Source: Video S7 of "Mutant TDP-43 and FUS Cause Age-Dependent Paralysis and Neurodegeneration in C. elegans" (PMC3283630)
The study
The authors made transgenic C. elegans that express full-length, untagged human TDP-43 or FUS, wild type or carrying an ALS-linked mutation, in the 26 GABAergic motor neurons (unc-47 promoter). They examine the animals' movement and motor neurons, and test a liquid culture assay of motility meant for screening.

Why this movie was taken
It is the time 0 recording for the strain expressing wild-type human FUS (wtFUS). Age-synchronized young adults were placed in liquid medium in a 96-well plate (20 µl and 20-30 worms per well, 20°C, on a shaker). Other movies show other strains and a later time point. This is a single greyscale stereomicroscope view of part of one well, with no fluorescent marker. The methods state a camera rate of 300 frames per second; the file has 299 frames, but whether it plays at that rate is unsure. No clock or scale bar is visible. The small dark particles in the well are not identified.

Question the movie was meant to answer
How do wtFUS worms move, if at all, at the start of liquid culture?

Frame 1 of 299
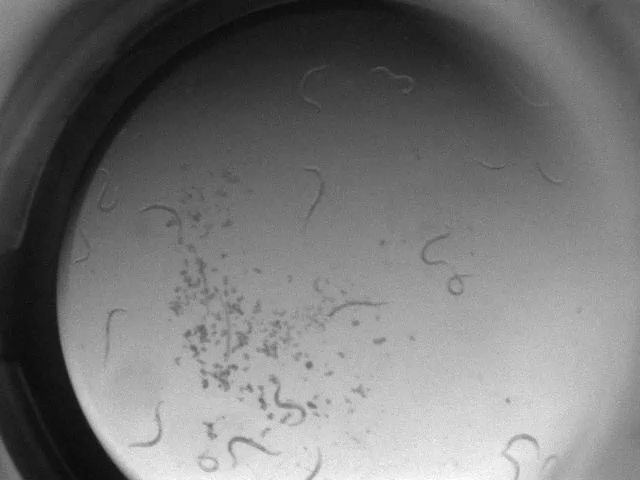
Each animal here is a young adult C. elegans whose body bends are its motor output. In normal worms, cholinergic motor neurons contract the body-wall muscle on one side and also excite D-type GABAergic neurons, which release GABA onto the opposite muscle and relax it. Alternating this between dorsal and ventral sides makes bends travel along the body. In liquid, where resistance is low, wild-type worms thrash in broad C-shaped bends at roughly two cycles per second.

This strain carries untagged wild-type human FUS, a mainly nuclear RNA-binding protein, in its GABAergic neurons. The recording asks whether that cross-inhibition still supports swimming when liquid culture begins. The neurons are unlabelled, so their health can be inferred only indirectly, from movement.

About twenty worms are visible, and their muscles hold many different postures: open C-bends, S-shapes, nearly straight bodies with one hooked end, and a few tight loops. This mixture would fit unsynchronized swimmers caught at different phases of the stroke, with the loops perhaps being deep bends or coils. Immobile worms could also rest in curved shapes, however, so one frame cannot distinguish thrashing from paralysis. The test is whether individual bends reverse or travel in later frames.

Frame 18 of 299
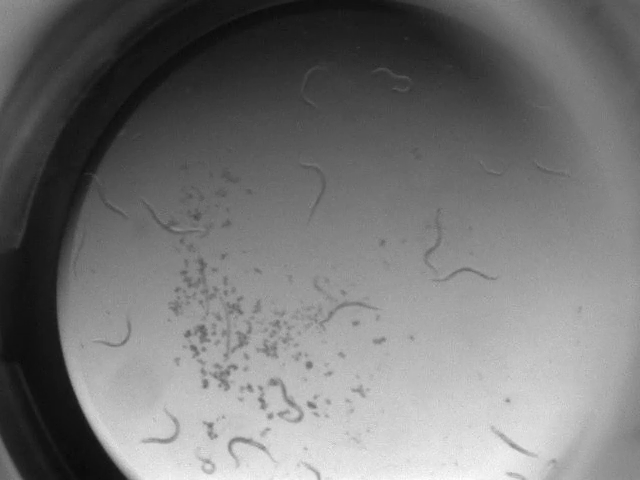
Most of these worms are swimming: opposite body-wall muscles contract in turn, so bends reverse sides while the settled particles stay put, which rules out fluid drift. One worm near the lower well edge goes from a C-bend through an S-shape into the opposite C and back to nearly its starting posture, about one full stroke in 17 frames. The central worm and the one beside the particles also complete about a cycle, while the worm at the left edge has managed roughly half.

At a typical two strokes per second, this would mean about 30 frames per second; 300 would imply an implausible 18 strokes per second.

The motor circuit therefore still alternates at time 0, so wtFUS has not abolished the rhythm, though subtler GABAergic defects remain possible. The looped worm on the right uncoils into a wave, so its loop was transient. Another loop near the lower edge and a few curved worms barely change; they may be pausing, slower or impaired.

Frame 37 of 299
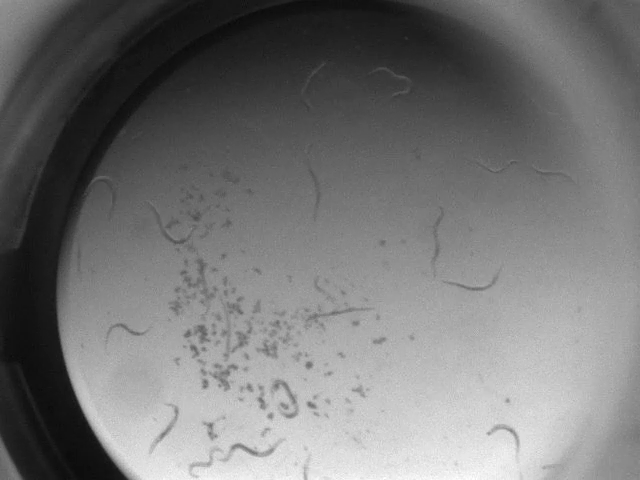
The motor circuit keeps alternating in most of these worms, but the stroke differs between animals. The lower worm of the right-hand pair arches, reverses into a U, re-arches and reverses again, roughly one and a half cycles in 19 frames. The worm beside the particles manages about one cycle, and the left-edge worm takes most of the interval to move its bend along the body and reverse its curvature. At time 0, wtFUS thus leaves rhythmic switching intact, with variable vigour.

The tight loop near the lower edge opens into a wave by about frame 31, so it was a temporary coil, not a fixed posture. The larger worm below the particles instead curls slowly into a loop and holds it. Such lingering could be a normal pause, or weak GABA inhibition of the shortened muscle inside the bend, which must relax before the body can reverse.

The lower-left swimmer briefly looks straight and short with a dark end, probably because it rolled and bent out of the focal plane. Two worms near the upper wall move little or not at all, and a faint straight object among the particles, perhaps a worm, does not move.

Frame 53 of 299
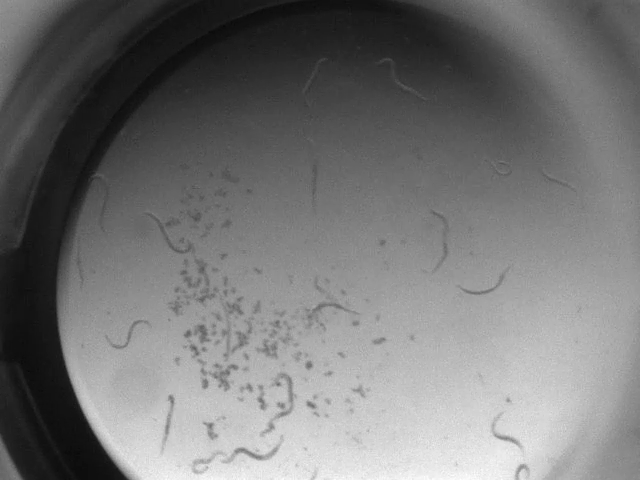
The motor circuit still alternates at time 0, and this interval shows that the worms can also release deep bends. The lower worm of the right-hand pair goes from a U through an S to an arch and back to a U, and the worm beside the particles also completes about one cycle in these 16 frames. The left-edge worm manages only about half, so its slower rhythm persists.

The larger worm below the particles opens its loop into a hook by about frame 45. Its contracted muscles can therefore relax, which argues against a fixed coil, though the slow release could be a pause or weak GABA inhibition. Meanwhile, a worm near the right wall curls from a shallow wave into a tight loop.

One of the worms near the upper wall, which I had called nearly still, unfolds its bent end, so it is not paralysed. The straight one among the particles remains motionless.

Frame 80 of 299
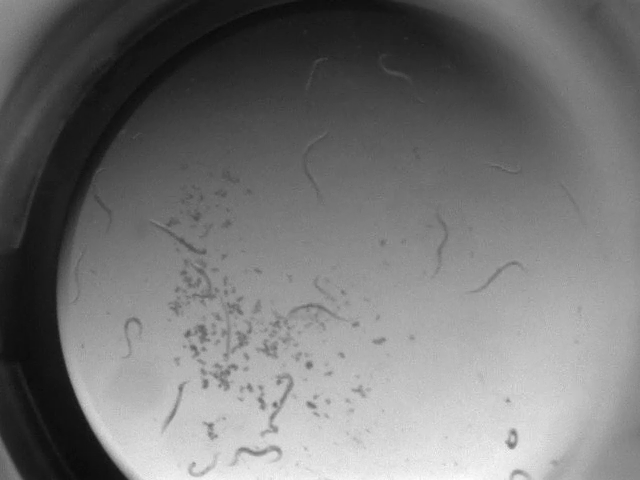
The motor circuits keep driving alternating strokes. The central worm, at the right fringe of the particles, arches at frames 53, 67 and 80, with a U at frame 75, giving roughly two cycles of 13-14 frames; the lower worm of the right-hand pair also passes from U to arch, U and arch again.

Other worms put the same muscles into deep coils. The slower left-edge swimmer bends until its body closes into a ring by frame 67, holds it for about 8 frames, then reopens to a hook. A worm near the lower right well edge tightens from an open bend to a small ring and is still coiled. The loop near the right wall opened by about frame 62. Coils here can thus be released. Their recurrence might reflect weak GABA relaxation of the shortened muscle inside the coil, or ordinary coiling in swimmers.

The lower-left worm looks straight until about frame 67, but its outline shortens and one end darkens at frames 54-57 and again at 62-64, with full-length phases between. It has probably rolled and is still bending toward and away from the viewer; from 67 its bends return to the image plane as a hook that opens again. The straight object among the particles remains still.

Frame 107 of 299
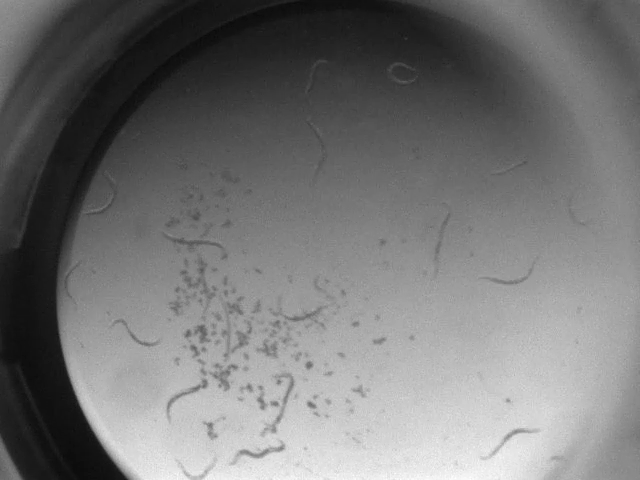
The motor circuit alternates between regular strokes and deep bends that the muscles hold, then release. The central worm and the lower worm of the right-hand pair go from arch to U, arch and U again, with U-bends about 15-17 frames apart. The worm at the upper edge of the particles keeps the rhythm but bends only shallowly, with a slight U near 90, an arch near 96 and a U near 103. Stroke depth can therefore fall while alternation continues. The lower-left worm arches, passes through an S into the opposite C and arches again, a full stroke now visible in the image plane.

The ring near the lower right edge opens from about frame 89 into a long wave. The slower left-edge swimmer tightens its hook almost to a loop by frames 93-98 without having reversed since its earlier ring, then unfolds into an S. Two smaller worms, near the left and upper right walls, also coil and reopen, while one near the upper wall closes slowly into a ring.

Held coils in several animals could reflect slow GABA-dependent relaxation of the muscle inside the bend, but ordinary coiling remains possible. The larger hooked worm below the particles and the straight object among them barely move, so activity remains uneven.

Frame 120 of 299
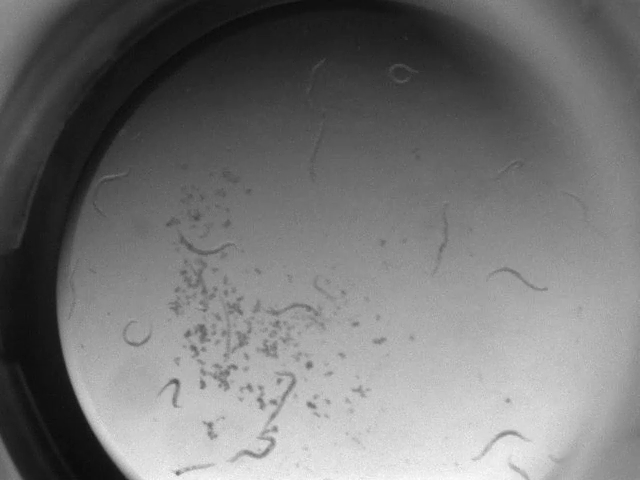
The motor circuit of the left-edge swimmer has switched sides: in the S its old bend shrinks toward one end while the opposite bend grows into a U by frame 113 and almost closes into a ring by 120. Its ring near frame 67 and tight hook near 95 curved one way, with no reversal between them, and this one curves the other way. Muscle on both body sides can therefore be driven into a coil, so the coiling is not a one-sided contracture. One explanation is a slow stroke that overshoots because the shortened muscle inside each bend is late to relax, but that remains a guess.

Neighbours show that fast switching persists. The central worm and the lower worm of the right-hand pair go from U to arch by frame 113, whereas the worm at the upper edge of the particles goes from arch to U by 116. The lower-left swimmer curls tightly, then refolds into a sharp V.

The worm near the upper wall keeps its ring throughout, with only one end shifting outward, so its release is slower. The larger hooked worm moves mainly its lower end, and the straight object among the particles remains still.

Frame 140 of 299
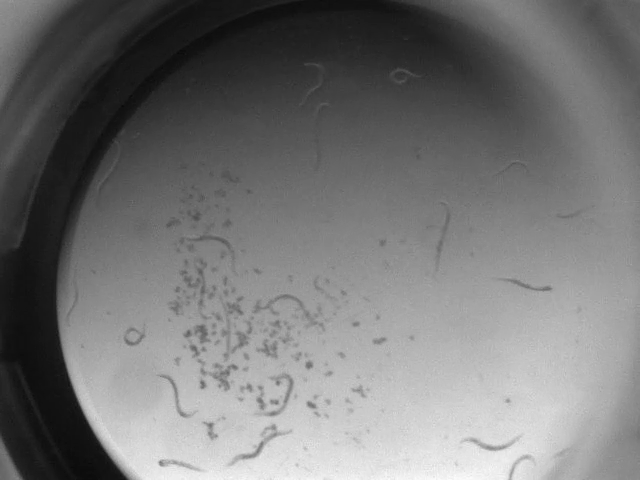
The left-edge swimmer now keeps contracting on one side instead of switching. Its near-ring tightens into a small closed ring by about frame 133 and is still shut at 140. From near-closure at 120 this hold already lasts 20 frames, far longer than the 8 or so of its earlier ring on the other side. With the ring near the upper wall also still shut, slow release now looks like the main feature. Late GABA relaxation of the shortened muscle inside the coil could contribute. However, worms that lack GABA transmission swim with slower and smaller bends [PMC7986531], so deep coiling is not what a general loss of GABA predicts, and ordinary coiling also fits.

Elsewhere the circuit still switches quickly: the worm at the upper edge of the particles goes U, arch, U, arch, and the swimmer near the lower right wall goes arch, U, arch, U, at about 13 frames per cycle. The lower-left swimmer swings from a sharp fold into a V and back, then lengthens into an S.

The larger hooked worm slowly bends its lower end the same way as its hook, forming a C, while a folded worm near the lower edge opens into a wave. The straight object among the particles stays still.

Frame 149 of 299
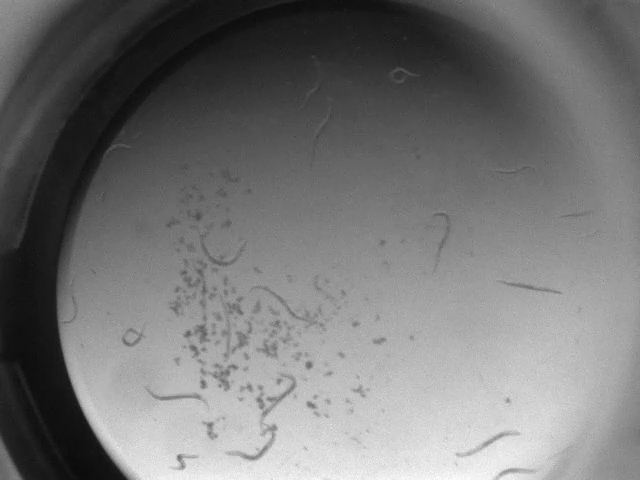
The motor circuits of the active swimmers send bends along the body rather than simply flipping it. In the worm at the upper edge of the particles, a new bend appears at one end, makes an S by frame 143, then spreads to turn the arch into a U by 149. The lower-left swimmer's bend also travels along its body, from S through U to a nearly straight posture with the opposite bend starting at one end. The central worm reaches a U by 146 and is already reversing. This needs coordinated contraction and relaxation along both muscle sides, so it is largely preserved in these animals at time 0.

The left-edge swimmer stays coiled, its ends still crossed, and the ring near the upper wall also persists. The left-edge hold since 133 exceeds a fast neighbour's 13-frame cycle, yet at roughly 30 frames per second would last only half a second, too short to imply lasting failure of inhibition.

The larger hooked worm straightens its lower end, so the C was not fixed. The straight worm among the particles remains still.

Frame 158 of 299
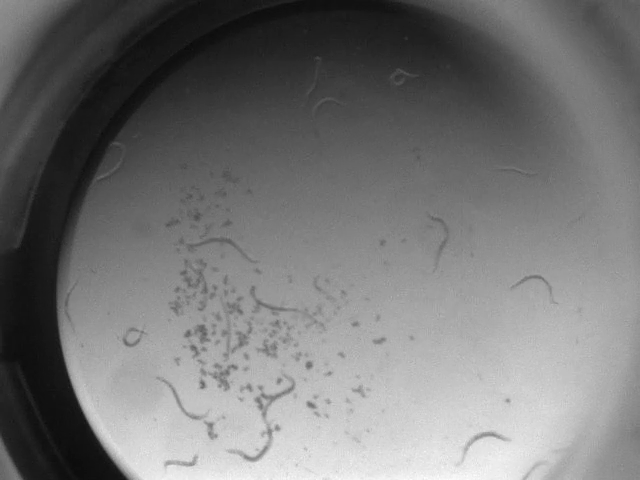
The motor circuit still sends alternating contractions along the active worms while others keep one side contracted. The worm at the upper edge of the particles converts its U into a shallow S by frame 153 and an arch by 157, about half a cycle in 8 frames. The lower-left swimmer arches by about 152, then its bend shifts along the body and a counter-bend makes an S by 158. Each change needs one side to relax as the other contracts, so that coordination persists at time 0.

The lower worm of the right-hand pair stays straight until about 153, then arches by 158. This could be a brief pause or a bend seen edge-on. Just below the upper wall, a swimmer that has been alternating since the start and has moved closer to the wall goes from a shallow wave to an arch, so its strokes carry it through the liquid. The slower worm beyond it, at the wall, only flexes slightly.

The left-edge coil has now stayed closed for about 25 frames, and the upper-wall ring for longer. Such prolonged coils coexist with fast swimming, so impaired relaxation, if responsible, is uneven between animals. The straight object among the particles remains still.

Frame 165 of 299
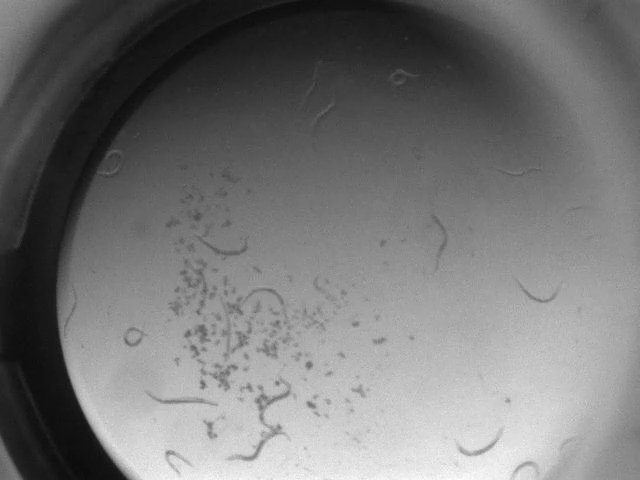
The motor circuits of four swimmers each complete about half a stroke in 7 frames, matching the 13-14 frame cycle seen earlier. The worm at the upper edge of the particles, the lower worm of the right-hand pair and the swimmer near the lower right wall pass from arch through S to U, while the central worm goes from U to arch. Their opposite phases show that each animal's own muscles, not shared fluid motion, drive the bends. The lower-left swimmer deepens into a U by frame 161, then nearly straightens, so its contracted side releases within about 4 frames.

Deep bends also form anew: a worm near the upper left wall closes its hook into a ring, and one at the lower right edge, partly out of view, deepens its arch. The left-edge coil has stayed shut since about frame 133, over two fast cycles, with its crossed ends drawn in further. This suggests sustained contraction rather than slow release under way, though weak GABA inhibition remains only a possible cause. The straight object among the particles stays still.

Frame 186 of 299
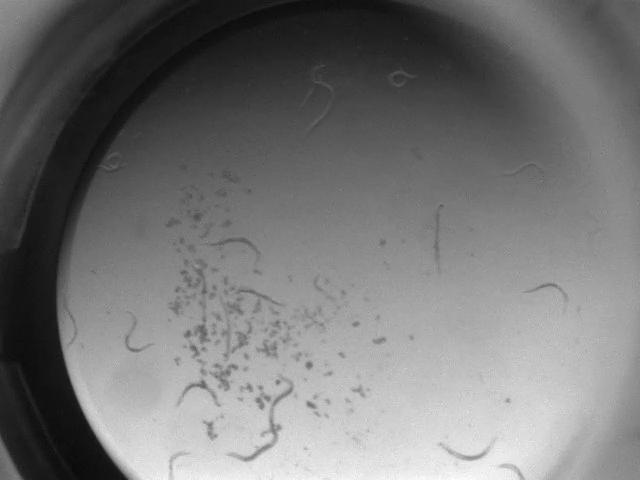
The left-edge swimmer's contracted side finally relaxes. Its coil, shut since about frame 133, loosens from about 172, opens through a hook by 179-183 and becomes an S with an opposite counter-bend by 186. The hold thus lasted about 40 frames, three fast strokes, yet unwinding took only about 14. Its circuit can still recruit the other side, so a locked muscle is unlikely; intermittently weak GABA inhibition or ordinary coiling both still fit.

Fast alternation continues in its neighbours. The worm at the upper edge of the particles and the lower worm of the right-hand pair both arch at about 172 and again at 186, a 14-frame cycle, and the lower-left swimmer goes arch, S, U, arch at a similar pace. The upper worm of that pair instead straightens by 169-172 and stays so, perhaps pausing or bending edge-on.

The worm at the lower right edge flattens its arch by about 170 and then re-arches, and the upper-left ring partly unwinds, but the upper-wall ring persists. The straight object among the particles remains still.

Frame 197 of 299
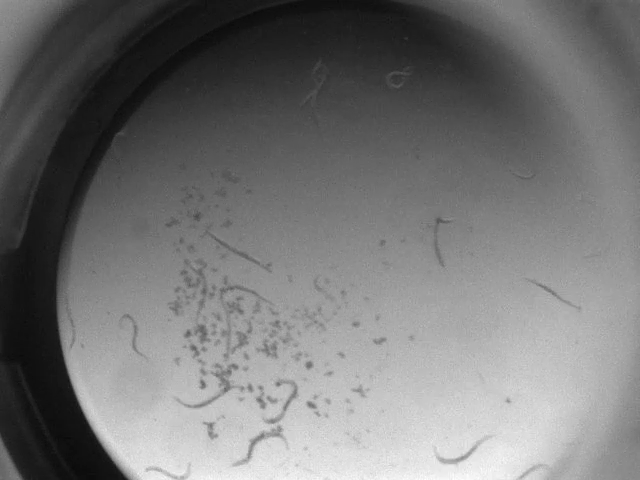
Two fast swimmers interrupt their alternation here. The worm at the upper edge of the particles and the lower worm of the right-hand pair both release their arches by about frame 191. Neither builds the opposite U that followed within about 7 frames before, and the first stays straight from 193 to 197. Relaxation clearly worked, so the missing step may be contraction of the other side. That suggests brief pauses, though rolling could turn a bend edge-on.

The rhythm itself persists nearby. The swimmer near the lower right wall goes U, arch, U in 11 frames, and the lower-left swimmer passes from arch through S to U. The upper worm of the right-hand pair ends its pause by sharply folding one end.

After uncoiling, the left-edge swimmer only slowly reshapes its S, while the upper-left ring opens along the wall. The upper-wall ring stays shut and the straight worm among the particles remains still. Deep coils, pauses and fast strokes thus coexist at time 0.

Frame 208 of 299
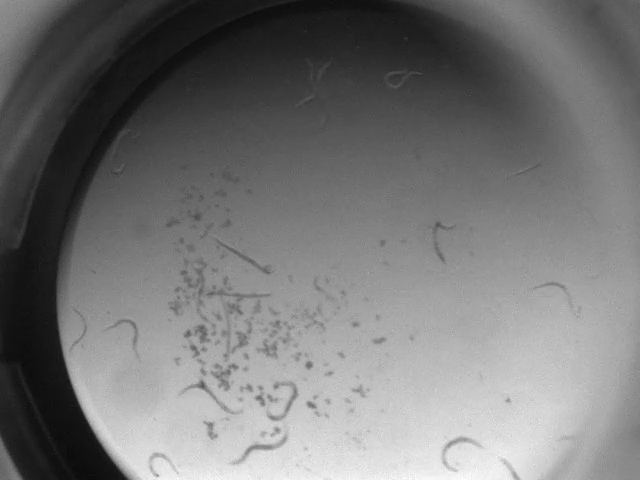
The central worm, until now one of the fast swimmers, stops: it releases an arch at frames 199-201 and then lies nearly straight across the particles. Its muscle relaxed within about three frames, so what is missing is the next contraction, although a bend seen edge-on could look similar.

Two other swimmers weaken rather than stop. The lower worm of the right-hand pair makes only a shallow opposite bend near 200, then curves at one end by 203-204 and builds an arch by 208. The worm at the upper edge of the particles flexes shallowly around 201-204, then straightens, as if that bend were not reinforced.

The lower-left swimmer still alternates, going from U to a deep arch by 203 and an S by 208. The one near the lower right wall takes about 11 frames from U to deep arch, slower than its earlier half-strokes.

The long-lived upper-wall ring loosens as one end extends, so its contraction is not fixed; slow GABA-dependent relaxation remains only one explanation. The larger hooked worm draws its ends closer, while the faint straight object among the particles remains still.

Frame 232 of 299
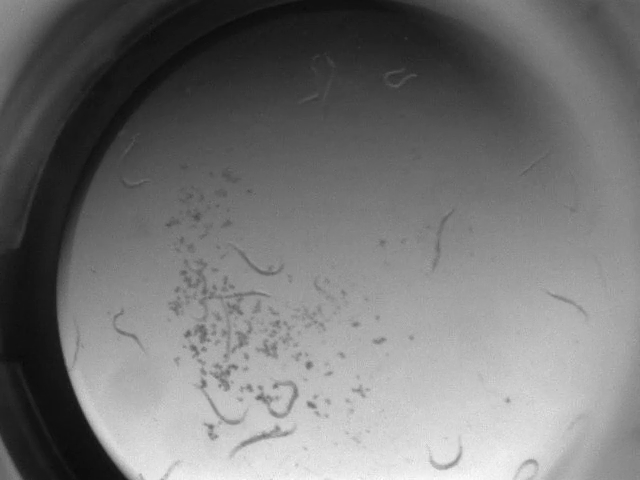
The motor circuit restores full strokes in a worm that had weakened. The worm at the upper edge of the particles, bending little since about frame 193, builds a U by 218-220 and an arch by 224-228, and is curving into the next U at 232. That puts it back on a cycle of about 15 frames. Swimming worms need GABA transmission to sustain fast undulation, and without it they slow and bend less [PMC7986531], so this pace suggests that inhibition still works in this animal.

The lower worm of the right-hand pair goes arch, U, arch by 221, then manages only a shallow opposite bend and looks nearly straight. Its partner's folded end relaxes over roughly 216-224. The central worm stays almost straight across the particles, making only slight flexes. Wild-type worms in liquid also alternate swimming with quiescence [PMC2834598], so such lulls need not come from wtFUS.

The lower-left swimmer and the one near the lower right wall keep alternating. The once-coiled left-edge swimmer takes nearly the whole interval to replace its arch with an opposite hook at one end, confirming its slowness. The upper-wall ring only parts its ends by 232. The larger hooked worm and the straight object among the particles scarcely change.

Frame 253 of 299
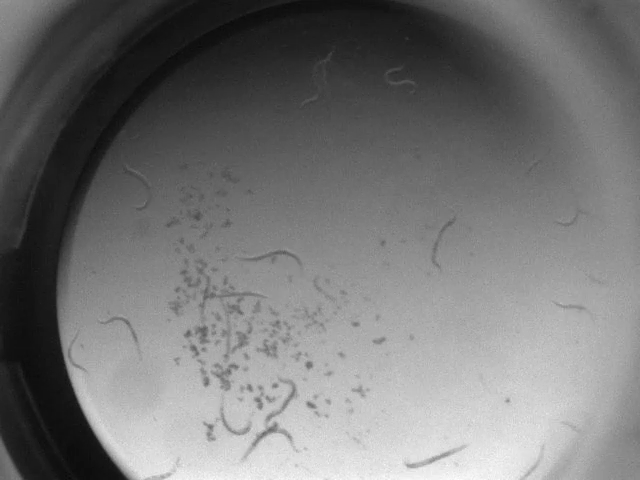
The sustained contractions that looked most stubborn finally release. The ring near the upper wall spreads its ends further and opens into an S from about frames 241-243. The larger hooked worm keeps its bend until about 243, then unfolds its lower end into an open wave by 253. Their muscles were therefore not locked, which argues against a permanent loss of relaxation, although weak or delayed GABA inhibition could still prolong such holds.

The rhythm continues elsewhere. The worm at the upper edge of the particles makes a U at 235, an arch at 239-243 and a U at 249, a 14-frame cycle, while the lower-left swimmer takes about 18-20 frames from U to U. The lower worm of the right-hand pair bends fully again, arching at 235 and reaching a U by 246-249. The central worm, by contrast, only bows slightly around 241-247 and then flattens, so its fast rhythm has not returned.

The slow left-edge swimmer unbends its hooked end by 239, then bends it the opposite way and spreads that curve along its body, only about half a stroke. The straight object among the particles remains still.

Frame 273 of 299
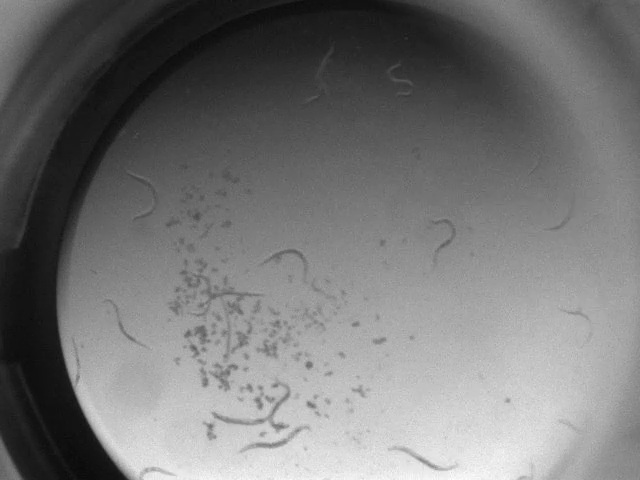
The motor circuits keep producing full strokes, and recently coiled worms now show that release can lead back to swimming. The worm near the upper left wall, earlier shut in a ring, goes from a C through an S at frame 260 to the opposite C by 263-266, and back by 273. Both muscle sides therefore contract and relax in turn within about 20 frames, so its earlier coil did not reflect lasting loss of inhibition.

The worm at the upper edge of the particles goes from arch to U and back in about 17 frames, slightly slower than before, whereas the upper worm near the right wall keeps a 13-frame cycle.

The worm to the right of the particles instead bends one end into a hook by 263 and holds it to 273. The slow left-edge swimmer reverses its end bend and then only straightens it into an S. Uneven GABA-dependent relaxation or normal variation could explain both. The opened upper-wall worm keeps its S, and the straight worm among the particles remains still.

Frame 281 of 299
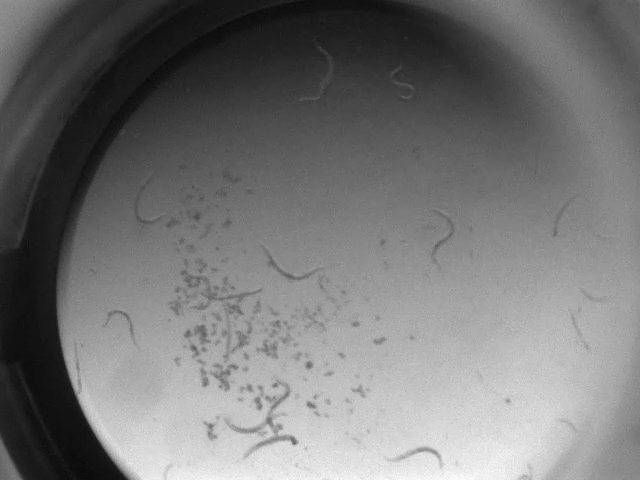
The motor circuits of the fast swimmers drive another half-stroke in about 8 frames, again by passing bends along the body. In the worm at the upper edge of the particles, the counter-bend starts at the end nearer the right, makes an S by 276-278, then spreads until the arch has become a U by 281. The formerly coiled upper-left worm straightens by 277 and reaches the opposite C, while the upper right-hand worm also reverses. One side must relax as the other contracts, so alternation remains intact in these animals.

The lower-left swimmer has moved against the larger hooked worm and overlaps its lower end. It lies straight at 274-275, then curves into a U by 281, so the bending there is its own stroke, while the larger worm's hook hardly changes. Two animals in contact can thus differ completely, one alternating and one holding its posture.

The hook held by the worm to the right of the particles loosens gradually, so it too is reversible. The slow left-edge swimmer only deepens a bend at one end, and the straight object among the particles stays still.

